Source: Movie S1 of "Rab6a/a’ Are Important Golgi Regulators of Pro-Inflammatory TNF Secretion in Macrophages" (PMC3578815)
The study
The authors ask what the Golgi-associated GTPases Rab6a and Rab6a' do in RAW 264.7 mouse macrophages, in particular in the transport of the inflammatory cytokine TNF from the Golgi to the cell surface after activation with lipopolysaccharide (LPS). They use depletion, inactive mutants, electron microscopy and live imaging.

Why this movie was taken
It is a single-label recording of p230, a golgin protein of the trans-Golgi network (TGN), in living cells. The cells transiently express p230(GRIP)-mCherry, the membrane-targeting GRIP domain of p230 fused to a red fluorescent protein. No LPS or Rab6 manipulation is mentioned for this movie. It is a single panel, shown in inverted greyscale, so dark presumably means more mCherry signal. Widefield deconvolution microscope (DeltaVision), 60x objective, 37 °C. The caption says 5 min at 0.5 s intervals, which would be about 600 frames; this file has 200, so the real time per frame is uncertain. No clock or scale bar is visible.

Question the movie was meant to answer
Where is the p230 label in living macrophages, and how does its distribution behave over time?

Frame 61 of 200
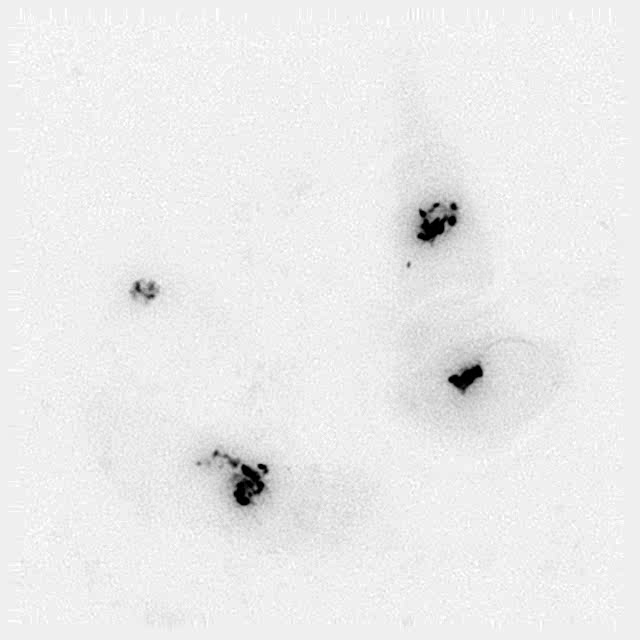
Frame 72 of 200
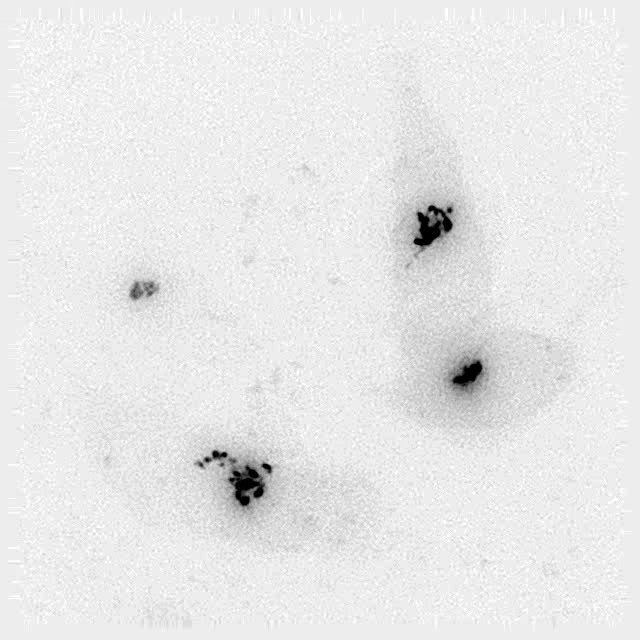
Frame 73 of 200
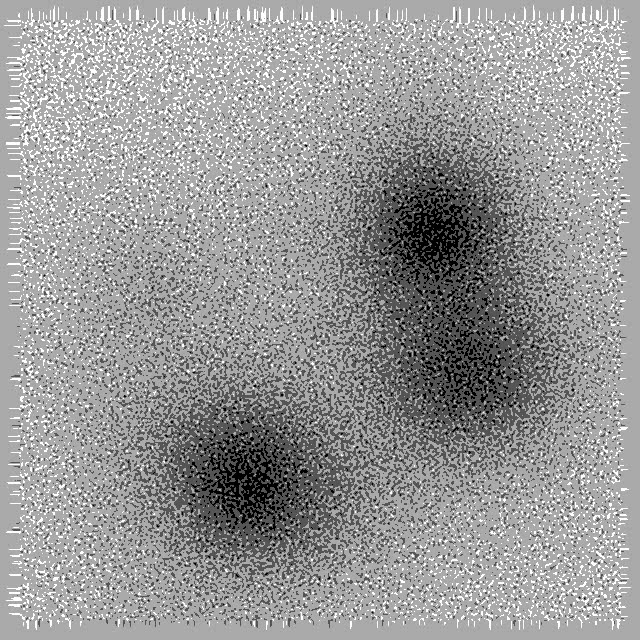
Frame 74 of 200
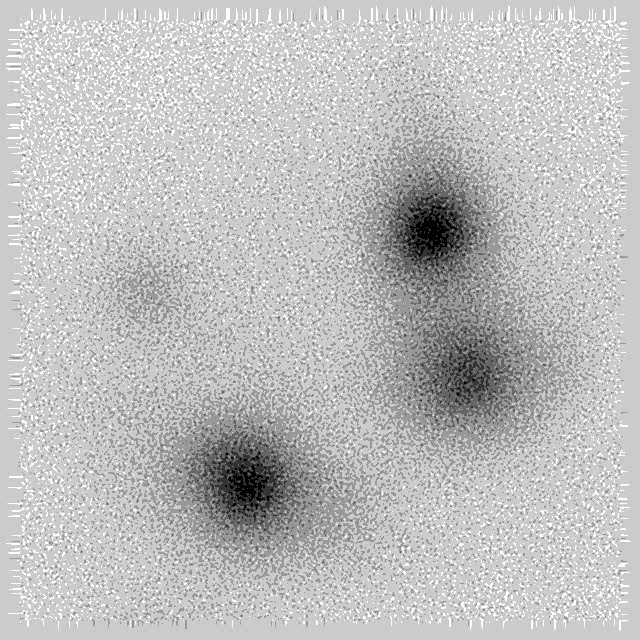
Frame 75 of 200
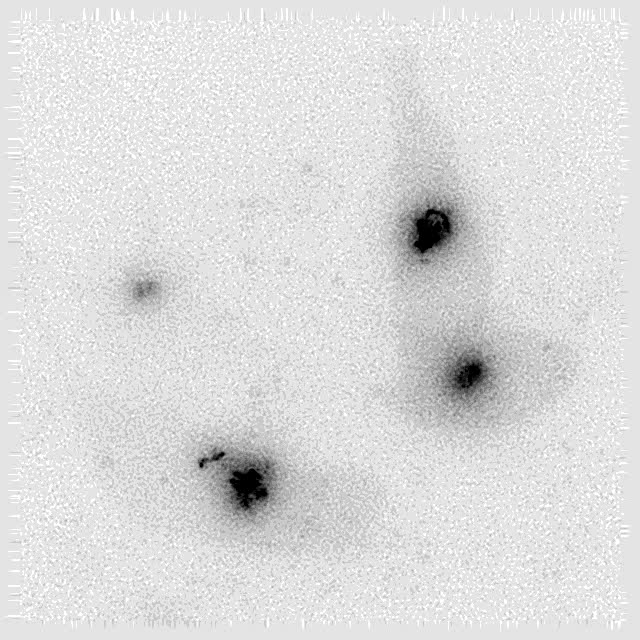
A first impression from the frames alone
Tubules and carriers from one TGN base repeatedly end at nearly the same spot near the cell flank. Frames: the carrier released at about 49-52 stops near the flank and a signal is still close to that point at 57, 61, 63, 69, 80, 86 and 91. The strand of 69-76 runs to it, a punctum is near it at 160, and the tip of the long tubule at 188-194 reaches about the same place, although the TGN changed shape in between. The notes stress the repeated exit site, not a shared end point. Inference: a persistent microtubule end, an endosome or a docking zone could fix both ends of one short export lane. If real, delivery is biased to a local target rather than spread around the cell.

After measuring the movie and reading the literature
One parked Golgi carrier; shared landing spot unproven
In one macrophage a packet that left the Golgi parked near the cell edge for at least 20 frames, but of five later Golgi excursions to that side only two weak ones ended close to the same spot, so a fixed landing site is not shown.

First, what could not be settled. Whether a docking zone, endosome or microtubule end fixes the spot cannot be tested, because none was labelled. The test that could be run, tip scatter against chance, was not significant when tubules were confined to the flank-facing sector (p=0.14), though wider sectors gave p=0.016-0.044.

Part of the observation is real. A tubule at the lower-left TGN pole, the one marked in Fig. 7A at frame 48, detaches at about frame 50, reaches y=278 at 52, springs back and parks at about (407,267). It stays within a few pixels from 53 to 72. Nothing was there beforehand and the field hardly drifts. After a focus loss at 73-75 a dimmer object lies nearby until about 91, probably the same carrier. This is one carrier in one cell, so the signals listed at 57, 61, 63 and 69 are not repeated arrivals.

Five later excursions go to that side; two end within about 5 px of the parked position. One is a faint strand at 97-101; the other is a dot at 179-185, when the TGN had moved down next to the spot. Both speak for the first reader and both are weak. The strand of 69-72 aims at the occupied spot but leaves a gap. The punctum of 158-166 forms about 11 px away, crosses the spot at 162-163 and moves on. The late tubule passes about 22 px beyond before shortening. In the late frames neighbouring positions were occupied as often as the parked one or more often: 24% and 21% against 31% and 42% at a site 8 px nearer the TGN. The region is revisited; a point is not demonstrated.

None of five other movies showed converging tubules, by eye on sampled frames and projections; S5 was too saturated to judge. In S2 a Rab6a-GFP punctum parks for about 90 frames and one reappears in the same place, but in a tight corridor and possibly through focus.

The source paper reports and counts dynamic p230 tubules; I found nothing on end points. Golgi fission hotspots and direct tracks to secretion hotspots are known for Rab6 carriers.

My conclusion is one real parked carrier plus a bias in direction. A shared landing target is not supported, but a loose one is not excluded.

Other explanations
Probabilities are for the main cause and sum with the best explanation to about 100%.
1. A fixed local docking zone, endosome or microtubule end that stops carriers (about 17%). For: at least 20 frames of parking; 2 of 5 later ends within 5 px; the 69-76 aim. Against: both near returns are weak (z 5-7) or next to a TGN that moved down; two excursions pass through; site empty at 113-152 and not more visited than neighbours later.
2. The parked object was a remnant re-contacted by a second TGN tubule at 69-76 (about 10%). For: alignment; integrated signal about 2,000-3,000 in most of frames 64-70, about 1,100-1,800 at 83-91. Against: coincides with focus loss and display rescaling; bridge not resolved.
3. Focus: objects drift in and out of one plane near the thin flank and only appear to stop there (about 6%). For: single plane, repeated focus changes. Against: rebound and 20-frame tracking in focus.
4. Static speck, stage drift or compression (about 2%): excluded for 53-72 by checks.

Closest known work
Nearest, opened by passages: PMC6605799. HeLa cargo follows direct tracks to secretion hotspots near focal adhesions, with RAB6 and ELKS; TNF-alpha gave hotspots too (E-cadherin and TNF-alpha: data not shown). Same: preferred tracks and local delivery. Differs: surface exocytosis with cargo, many cells. Left as new here: only that one p230(GRIP) carrier in a RAW macrophage parks close to the TGN.
PMC5665954, opened by passages: RAB6 vesicles leave at stable Golgi fission hotspots at its extremities. Same: reused exit pole. Differs: exit, not end point.
PMC5474736, PMC7360120 (abstracts only, not opened): ELKS docks or captures Rab6 carriers at fixed places.
PMC3578815 (source, opened). The earlier p230/TNF paper was searched for and not returned.

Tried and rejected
Static speck before 49: rejected. Stage drift: rejected. Tips tighter than chance: not established in the flank sector, nominally so in wider sectors; the null was not rerun with the 97-101 and 179-185 events. Site uniquely occupied: rejected against neighbours, though the late windows are contaminated by the TGN itself moving down. Strand-to-carrier bridge: gap signal rises at 68-72, stays high after refocus, and rises at 65 because the carrier itself elongates, so not a clean test; zooms show a gap at 69-72. Intensity transfer: confounded. Blur filter flagged none of the defocused frames, so they were excluded by eye. My first draft missed the 97-101 and 179-185 near returns and the crossing at 162-163; all are now included.

